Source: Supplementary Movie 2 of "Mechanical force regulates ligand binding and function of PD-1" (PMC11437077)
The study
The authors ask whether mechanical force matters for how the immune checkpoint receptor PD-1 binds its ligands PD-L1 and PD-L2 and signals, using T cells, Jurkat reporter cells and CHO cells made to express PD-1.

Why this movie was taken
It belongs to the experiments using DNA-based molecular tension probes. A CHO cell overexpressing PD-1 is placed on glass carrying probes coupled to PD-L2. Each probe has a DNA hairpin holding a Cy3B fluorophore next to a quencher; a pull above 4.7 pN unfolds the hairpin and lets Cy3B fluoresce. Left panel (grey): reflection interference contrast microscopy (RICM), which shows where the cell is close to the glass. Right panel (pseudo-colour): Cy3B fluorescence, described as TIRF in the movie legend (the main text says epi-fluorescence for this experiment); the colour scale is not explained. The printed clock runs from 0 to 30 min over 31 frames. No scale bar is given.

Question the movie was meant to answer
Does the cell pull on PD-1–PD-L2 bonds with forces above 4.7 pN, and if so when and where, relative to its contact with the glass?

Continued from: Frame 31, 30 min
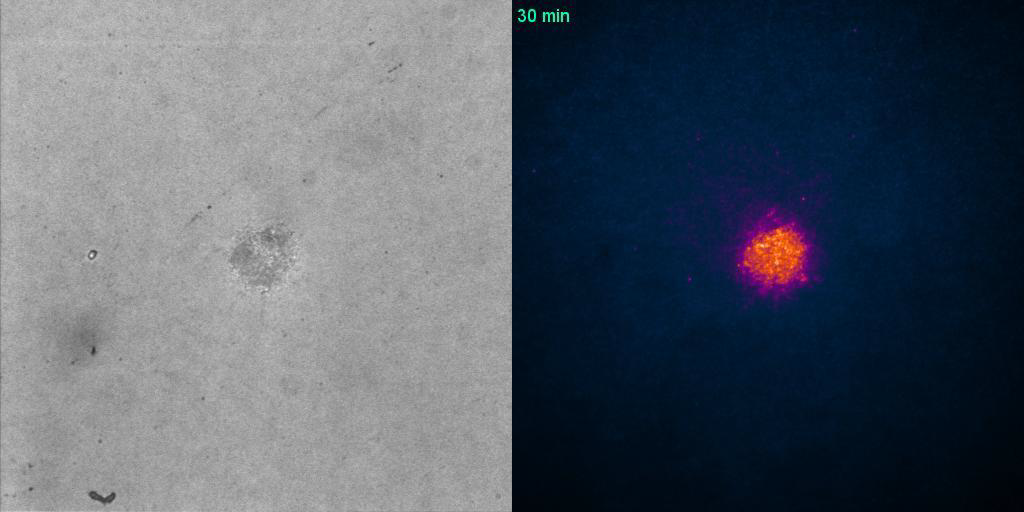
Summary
The CHO cell brings PD-1 to PD-L2 on DNA probes anchored to the glass. Cy3B should brighten when the cell pulls a bound probe beyond about 4.7 pN, and generally dims when the hairpin is released and refolds. Total brightness therefore mainly reports how many probes are open, not the force on each.

At 0 min the contact is small and Cy3B faint and diffuse. Over the first 6 min the footprint widens by roughly 40% and darkens in RICM, and Cy3B rises and develops small spots. Two clusters lead at 7 min and lose that lead by 10, while a third, near the margin, stays among the brightest sites until about 19 min. By 14 min many spots fill the center while the periphery stays dim. Cy3B appears to jump at 14 min and to dip at 13, 18, 20–22, 26 and 29 min, but the far background makes the same swings. With that flicker set aside, the central signal climbs almost steadily to 30 min. The footprint meanwhile keeps darkening and widens slowly. The cell has probably kept bonds loaded, or replaced those that broke.

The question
Partly answered. Cy3B rises beneath the cell and matches its RICM contact, which supports pulling above 4.7 pN. The signal is ambiguous at 0 min, convincing by 6–7 min, strong and central at 14–17 min, and broadest at 30 min. It lies inside the contact, without a persistent bright rim, and keeps growing after most spreading has ended.

The movie shows when and where probes brighten, but not the source or exact size of the force. It has no ligand-free, PD-1-blocked or actin-inhibited control. In CAR T cells on similar probes, blocking actin polymerization abolished the signal and inhibiting myosin did little (PMC12633340); whether CHO cells pull on PD-1 in that way is not shown. Autofluorescence, or probes permanently unquenched by damage, could add signal. Shared flicker makes small frame-to-frame changes unreliable.

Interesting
Load lags behind contact. By 6 min the footprint has made more than half of its gain in area and closeness, but central Cy3B only about a quarter of its gain on the display scale. A smooth, closely apposed lobe on one side is relatively weak in Cy3B at 17 min and much stronger by 24. Pulling may need PD-1 to accumulate or actin to reorganize first; alternatively, damaged probes may accumulate. I am fairly sure of the lag, not its cause. Imaging tagged PD-1 and actin alongside Cy3B, then inhibiting actin late, would test this; Cy3B that persists after the cell is removed would indicate damage.

The Cy3B is granular; some clusters lose their lead within minutes and others last ten minutes or more. These may be PD-1 clusters or small sites of actin pulling. The granules are clear, the turnover of bonds within them is not. Faster imaging with tagged PD-1, and strands that lock opened hairpins, could separate brief from sustained pulls.

A fine process is visible in RICM from about 5 min to the end, fainter after 24 min, and a weak Cy3B streak lies along its base from 4 min onward. It may pull on PD-1 throughout, or be a passive retraction fiber held under tension. I am unsure which; membrane and actin markers with control ligand would help.

